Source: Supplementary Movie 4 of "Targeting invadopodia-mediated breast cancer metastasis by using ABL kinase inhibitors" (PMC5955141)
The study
The authors treat MDA-MB-231 human breast adenocarcinoma cells with inhibitors of the ABL family kinases (Abl and Arg) and study invadopodia, matrix degradation, cell motility and invasion, in culture and in mouse xenografts.

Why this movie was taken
It is one condition of a 3D scratch wound assay, most likely GNF-5 (10 µM), an allosteric ABL kinase inhibitor. Cells were plated on Matrigel, the layer was scratched, and more Matrigel was laid on top, so the cells are embedded in matrix. Single panel, phase images from an IncuCyte Zoom, with no fluorescent marker. The wound is the horizontal gap between the two cell areas. One frame per hour for 12 h; the printed clock runs from 0:27 to 12:27 (h:min). Scale bar 300 µm; field 1.43 x 1.97 mm.

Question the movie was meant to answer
How do the cells at and behind the wound edges behave over 12 h in this condition, and does the gap change?

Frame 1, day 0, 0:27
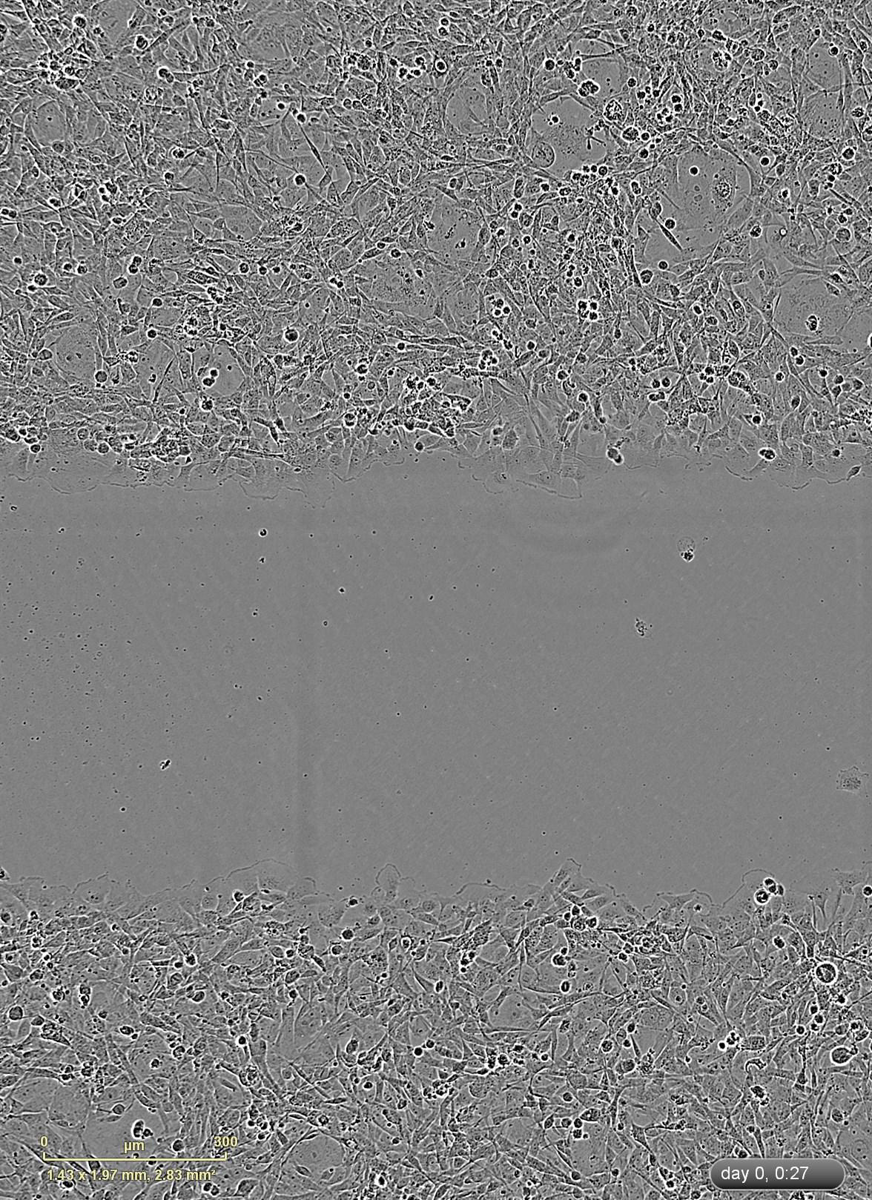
These MDA-MB-231 cells are mesenchymal breast cancer cells with little E-cadherin, so they usually migrate as loosely associated individuals rather than as a tight epithelial sheet. Here they sit between two layers of Matrigel, so to enter the wound they must push or squeeze through matrix, or digest it. In other work, actin polymerisation drives their leading protrusions, while invadopodia deliver proteases such as MT1-MMP; Abl and Arg support this machinery, partly through cortactin phosphorylation. GNF-5, the probable treatment, would hold these kinases inactive through their myristate pocket. The movie tests whether cells can still invade, though phase contrast cannot show invadopodia or degradation directly.

At the start, both populations are dense, with spindle-shaped and polygonal cells crowded behind the margins, and the wound is about 650 µm wide and nearly cell-free, holding only scattered remnants probably left by the scratch. The edge cells have already spread thin, broad lamellipodia into the gap, so they are attached and polarised toward free space, with protrusion working at this point. Some very large, flat cells, possibly polyploid, lie among the smaller ones. Many rounded, refractile cells could be dividing, dying or poorly attached; one frame cannot separate these.

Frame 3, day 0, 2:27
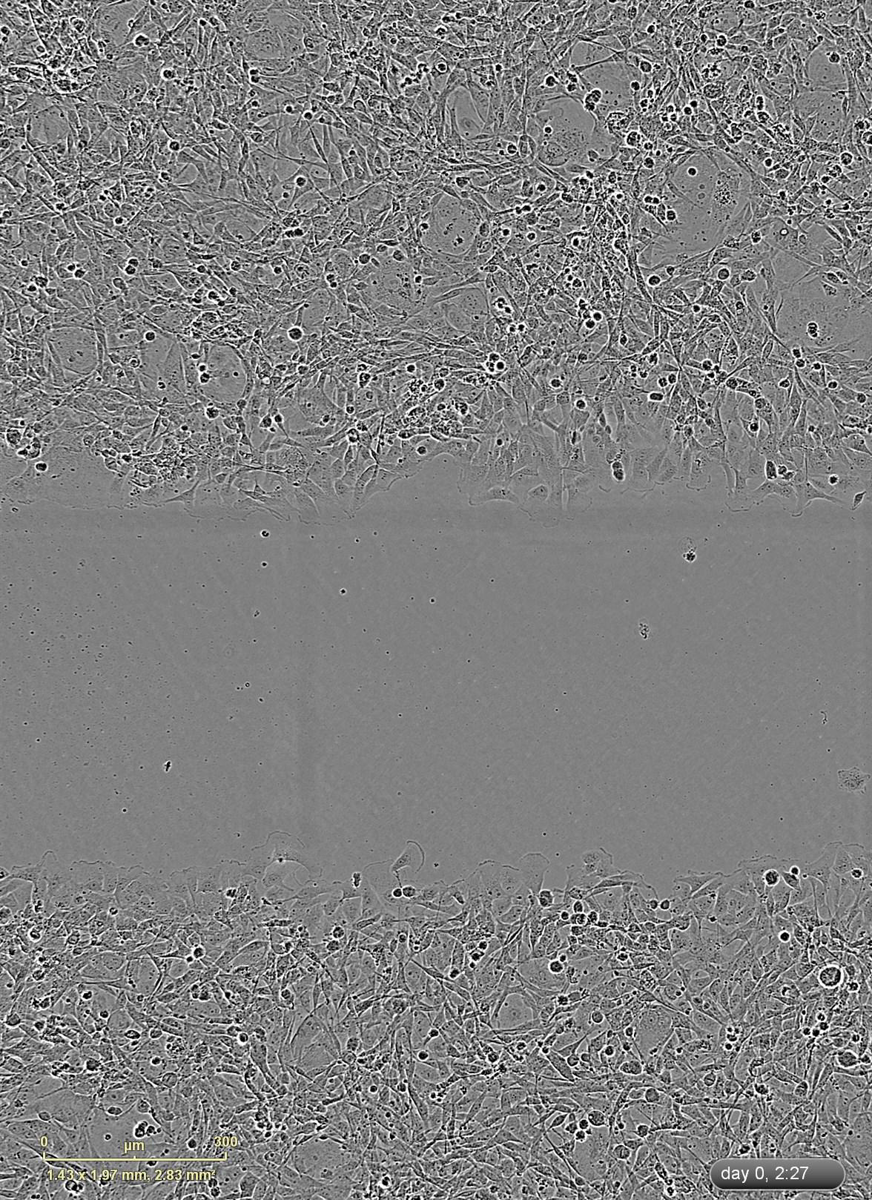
Both cell populations are now migrating into the wound, each edge advancing roughly 35 µm in two hours, so the gap narrows to about 580 µm. Remnants in the gap barely shift, so the cells are crawling in rather than being carried by contracting matrix, and two hours is too short for division to explain much of it.

Lamellipodia lead, and cell bodies follow: along much of the upper margin, spindle cells now point into the gap where mostly thin lamella lay before. Actin-driven protrusion probably pulls on new integrin adhesions while myosin brings up the rear. The advance is uneven, with one concave stretch of the upper edge hardly moving and single cells pushing ahead of the lower edge with broad lamellae, which fits loosely coupled mesenchymal cells.

If this is GNF-5, ABL inhibition does not block early entry. It does not visibly slow it either: in the movie that file order makes the DMSO control, the gap also loses about 70 µm over these two hours. The cells may be following the interface between Matrigel layers, which could need little proteolysis.

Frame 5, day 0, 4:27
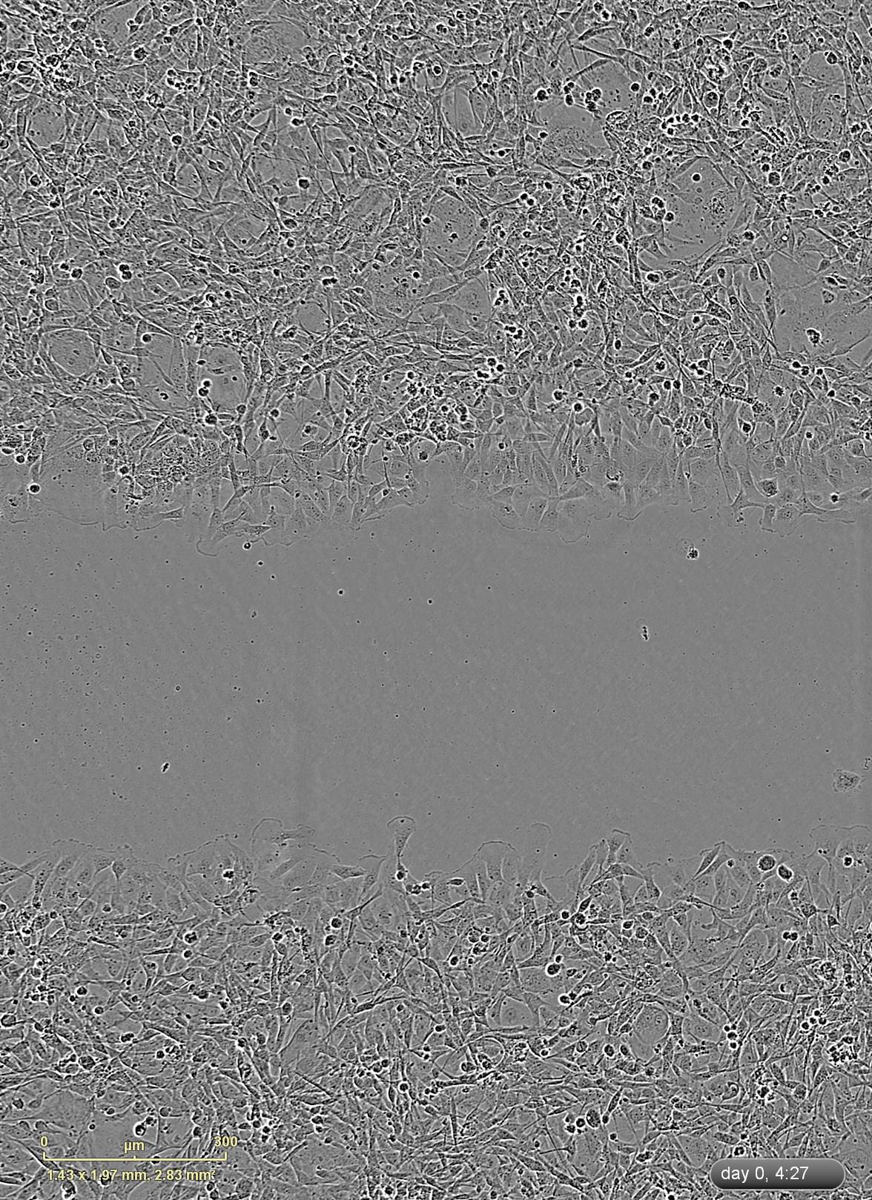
The cells keep invading at nearly the same pace, and the movement now reaches deeper into both populations. Each edge gains roughly 25-35 µm, narrowing the gap to about 520 µm. Remnants out in the gap stay put, so crawling still explains the closure; one rounded remnant shifts by about 35 µm, but only as the upper margin reaches it, so cells are probably pushing it ahead.

Behind the front, cells in the first few rows are spreading out and lengthening toward the wound, most clearly along the upper margin, where a loosened band of oriented cells has widened. Leaders probably free space as they move, and contact inhibition of locomotion may steer followers into it. The large flat cells deeper in the upper layer hardly move, so the population is not shifting as one sheet.

On the lower edge, one leader keeps a fan-shaped lamella ahead of a narrow body, holding its front-rear polarity. The concave stretch of the upper edge still lags. If ABL is inhibited, polarised protrusion and persistence remain sufficient for steady entry.

Within the lower layer, two giant cells that had been rounded since the start break up one after the other, the first by 3:27 and the second by 4:27, each into a cluster of small, blebbing bodies. They may be dividing into several daughters or dying; without a nuclear marker these look alike.

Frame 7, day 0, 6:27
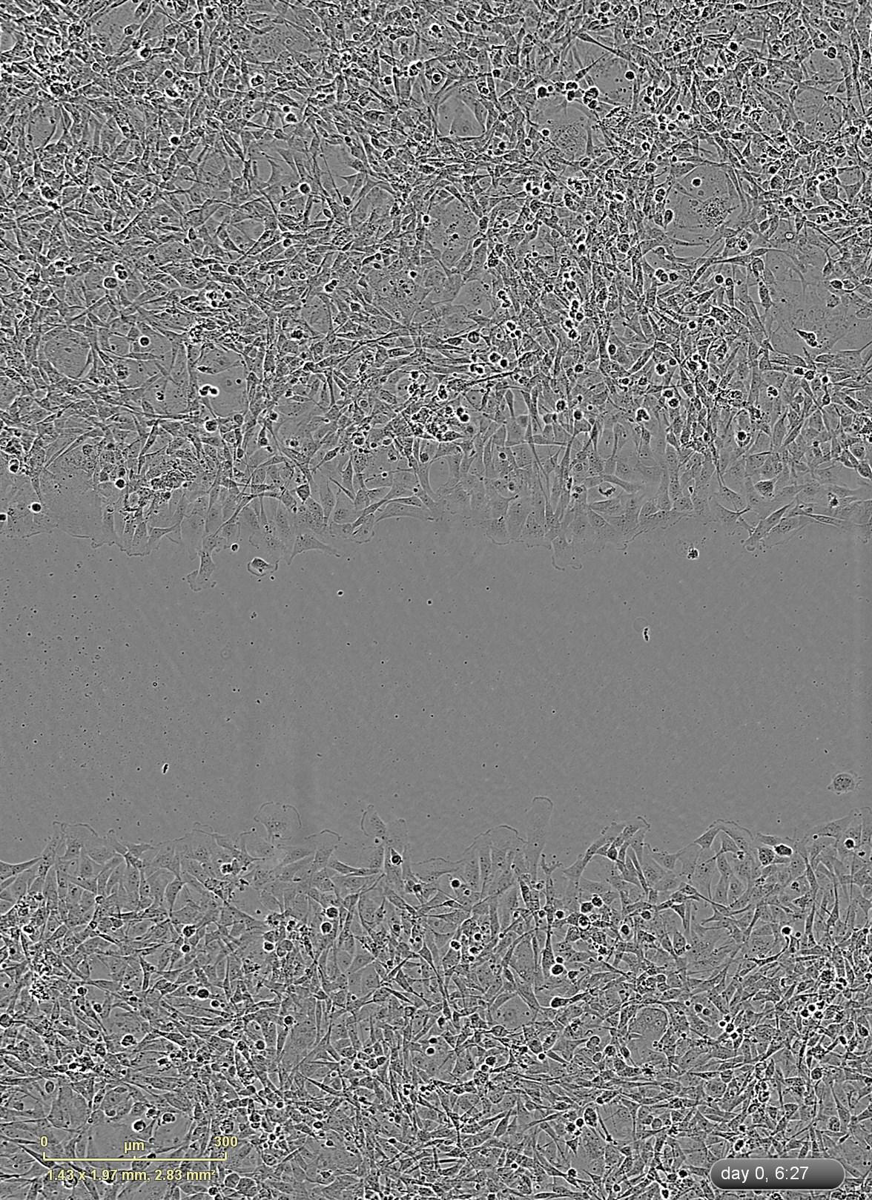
Both populations keep invading, and recruitment of cells behind the front is now clearer. The gap narrows by roughly 55 µm to about 460 µm, with only slight slowing, and the upper edge appears somewhat faster than the lower. Behind the upper margin, several followers have drawn out into long spindles pointing at the wound, as if threading between flatter neighbours; the large flat cells deeper in still hold their places. The once-lagging concave stretch has moved forward and is now closer to the rest of the edge, probably as cells spread into the free space there.

Direction varies from cell to cell. One upper leader has pushed about 60 µm into the gap, whereas the lower leader with the fan-shaped lamella has mostly veered sideways, and cells at one end of the upper margin lie along the edge and gain little. Close to the upper leader, a spindle cell has come off the margin and contracted into a compact body that still puts out a lamella, so contact with neighbours can be given up within an hour. Protrusion therefore remains active, while persistence is weaker in some cells than I suggested earlier. Without the control, that cannot be assigned to ABL inhibition.

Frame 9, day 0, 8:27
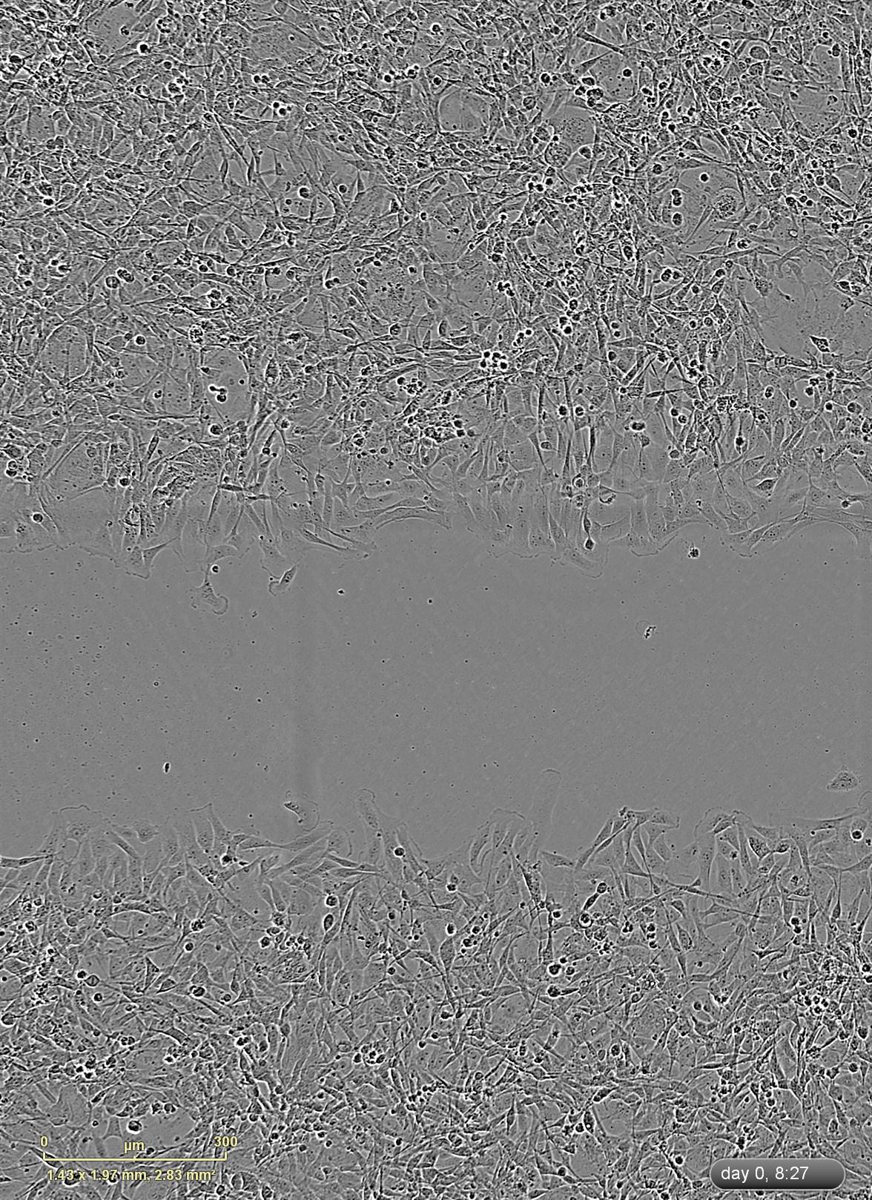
The two populations keep crawling toward each other, but more slowly, and a few cells at the front are loosening from their neighbours. The gap narrows by only about 30-45 µm to roughly 430 µm, less than in any earlier two-hour span, with both edges gaining less. In the movie that file order makes the DMSO control, the gap still loses about 70 µm over the same hours, so the slowing is not simply what these cells do at this stage.

Behind the upper margin, more followers have become long, parallel spindles pointing at the wound, probably aligned by free space ahead and crowded neighbours on either side. Where edge cells instead lie along the margin, the front gains least, so orientation seems to matter as well as motility.

The upper leader has moved about 40 µm farther, keeping a curved lamella ahead of its body. Beside it, the compact cell that had come off the margin has elongated again, and a lower-edge cell with a crescent lamella is nearly detached, which fits weak cell-cell adhesion.

An isolated cell in the gap, attached since the start but without a clear front, has drawn out to a point on one side, so at least one cell left behind by the scratch is alive and can reshape its adhesions.

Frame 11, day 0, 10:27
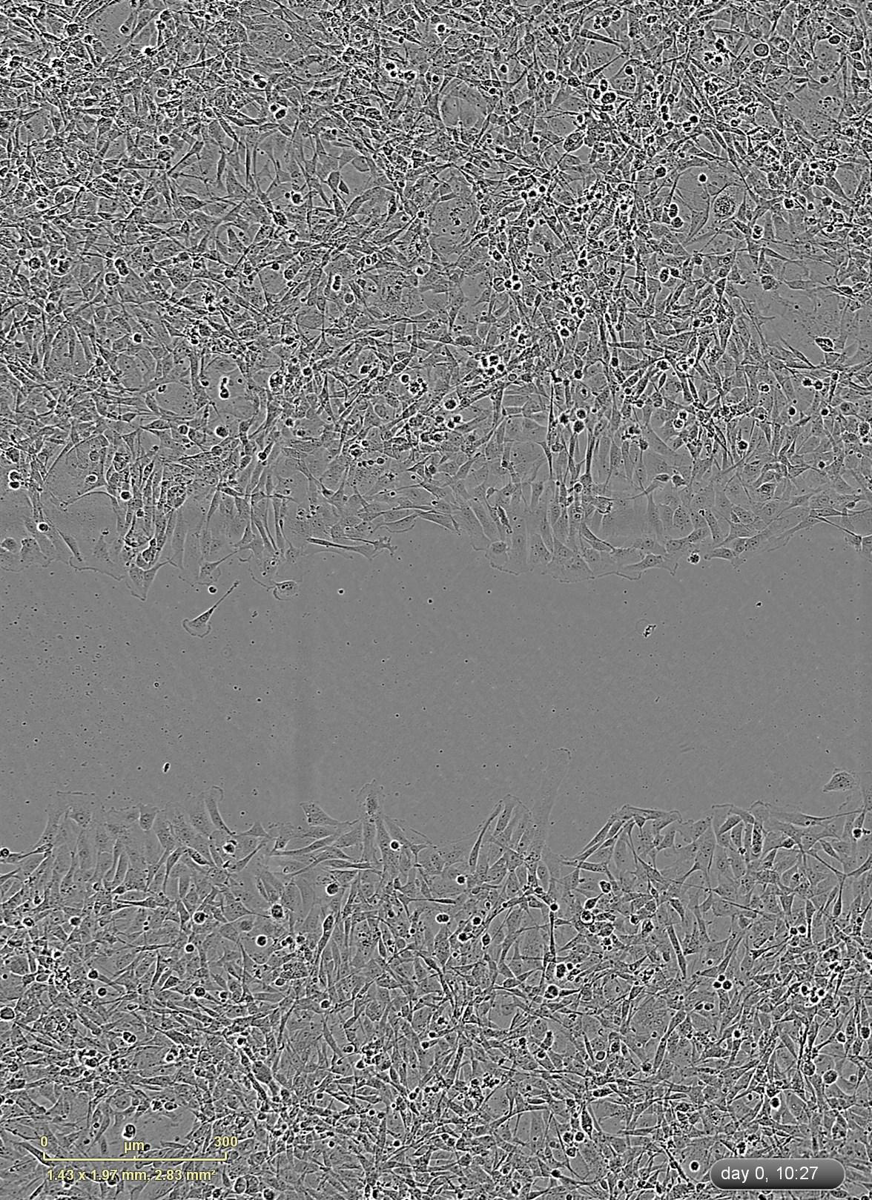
The cells continue to invade at the reduced pace: the gap loses about 35-40 µm, leaving roughly 390 µm. The upper front has now reached a stationary remnant it lay short of before, again supporting crawling over matrix contraction.

The upper leader has left its neighbours. Its fan-shaped lamella points into the gap while a long, thin tail trails toward the margin. Between 9:27 and 10:27 the tip of the tail stays where it is as the front moves about 20 µm, so protrusion is outrunning rear release, probably because rear adhesions or matrix hold the tail. Slow adhesion turnover under ABL inhibition could contribute, but one cell cannot show that. The cell beside it has gained little ground, and lamellae of the margin have caught up with it. On the lower side, the apparently detaching crescent-lamella cell seems instead to have rejoined its neighbours, so protruding ahead does not commit a cell to leaving.

Behind the upper edge, a column of crowded cells has moved up toward the front, while spindles lying along the margin still gain little.

Deep in the upper layer, some of the giant flat cells start to draw in. One pulls its margin toward its granular centre, which is compact and refractile at 9:27 and then relaxes a little, and its smaller neighbours move into the space around it.

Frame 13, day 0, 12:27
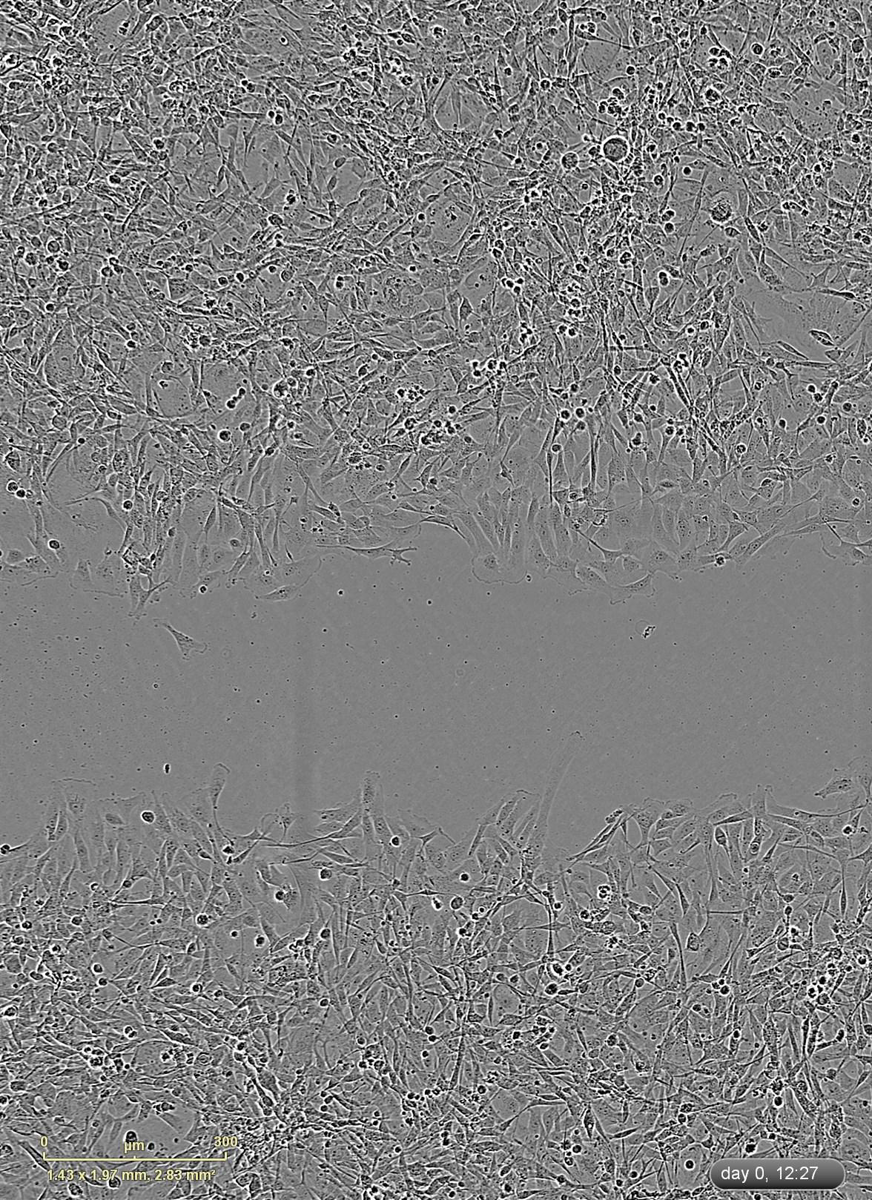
The cells are still invading at the end: the gap loses about 35 µm and is now roughly 360 µm, a little over half its starting width. Closure has eased from about 70 µm in the first two hours to about 35 µm in each of the last two spans, so the slowing looks real. Matrix resistance, relief of crowding or the inhibitor could each contribute.

The upper leader's tail stays anchored until 11:27, stretched to about 100 µm, while the front of the cell breaks from one fan into several points. By 12:27 the tail has let go and the cell has lengthened along a new axis with a broad lamella at its front. Its front still gains about 35 µm, as in earlier spans, with a sideways shift as well. Rear adhesion therefore held the tail for at least two hours but did not stop the cell, and losing its neighbours changed its heading more than its speed.

On the lower edge, one thin cell has stretched about 30 µm farther into the gap while staying connected behind, and the advancing margin has now met the isolated cell that sat alone in the gap.

Deep in the upper layer, two large cells are round by 11:27, the bigger about 40 µm across, and stay round at 12:27; they are probably the pair that lay flat there earlier. A third giant, already drawn in by 10:27, remains compact. They may be entering mitosis or detaching and dying; none divides here.

If this is GNF-5, ABL inhibition leaves invasion possible, though slower late on: in the movie that file order makes the DMSO control, the gap loses about 50 µm over these last two hours.

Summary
MDA-MB-231 cells sandwiched between Matrigel layers invade a wound by actin-driven crawling, with only loose ties to one another. At 0:27 edge cells already held broad lamellipodia over a nearly cell-free gap of about 650 µm. By 2:27 both populations were advancing while remnants out in the gap stayed put, which argues against matrix contraction. Between 4:27 and 6:27 the response reached followers behind the front, which lengthened toward the wound, probably guided by free space ahead and crowding on either side; this oriented band deepened to the end. Large flat cells deeper in drifted far less than the front, so the layer did not slide as one sheet. From about 6:27 closure slowed, and a few individuals came loose. By 9:27 one upper leader had separated, trailing a tail that stayed anchored until 11:27 and was released by 12:27. The gap then measured about 360 µm, and closure had eased from about 70 to 35 µm per two hours. Invadopodia, matrix digestion and ABL activity cannot be seen here.

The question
The movie clearly answers how cells behave in this one condition: both edges invade, and the gap narrows to a little over half its width without closing. The frames at 0:27 and 12:27 show the net change; those at 4:27 and 6:27 show followers elongating toward the wound, and those at 8:27 to 12:27 show the slower late advance and the leader separating. Most cells keep contact with neighbours, and those lying along the margin gain least.

The drug question is answered in part by the companion movies, whose treatments are inferred from file order. Over 12 h the gap loses about 290 µm here, 400 µm in the likely DMSO control, 310 µm with likely imatinib and 360 µm with likely nilotinib. Control and this movie start alike, about 70 µm in the first two hours, and part after about 6 h, when the control keeps its pace longer. If this is GNF-5, ABL inhibition does not abolish entry but is associated with less sustained invasion. In other work, nilotinib reduced migration, Matrigel invasion and matrix degradation of MDA-MB-231 cells (PMC4372365). With one field per condition, and fields that differ in crowding and starting width, this is a comparison of examples, not a measured drug effect. Movement along the Matrigel interface may need little proteolysis.

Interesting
Closure slows here after about 6 h but much less in the likely control, although early entry is the same. A slow loss of adhesion turnover or of matrix digestion could do this, and so could local crowding. The difference is clear in these two fields; its cause is not. Replicate wounds, a protease inhibitor and a labelled matrix would test it.

The upper leader keeps its tail tip fixed from 9:27 to 11:27 while the body pulls away, then releases it and turns, yet its front keeps gaining about 35-40 µm per two hours. Rear adhesion seems to shape the cell more than it limits its speed. Confidence is moderate, from one cell; paxillin and membrane labels, with and without ABL or Rho kinase inhibition, would test it.

One lower-edge cell, already a fan at 2:27, stretches into a thin tongue roughly 200 µm long by 12:27, still connected behind. Rear release or contractility may lag protrusion. The stretching is fairly certain, the cause is not, and the tongue could hide more than one cell.

Giant cells change state in both layers. Two that were rounded from the start in the lower layer break into clusters of small bodies by 3:27 and 4:27, and several giants in the upper layer draw in or round up from about 8:27. They could be polyploid cells dividing into several daughters, or dying. The shape changes are clear, ploidy and fate are not. A histone reporter, a caspase dye and longer imaging would separate these, and counts against DMSO would test any drug effect.

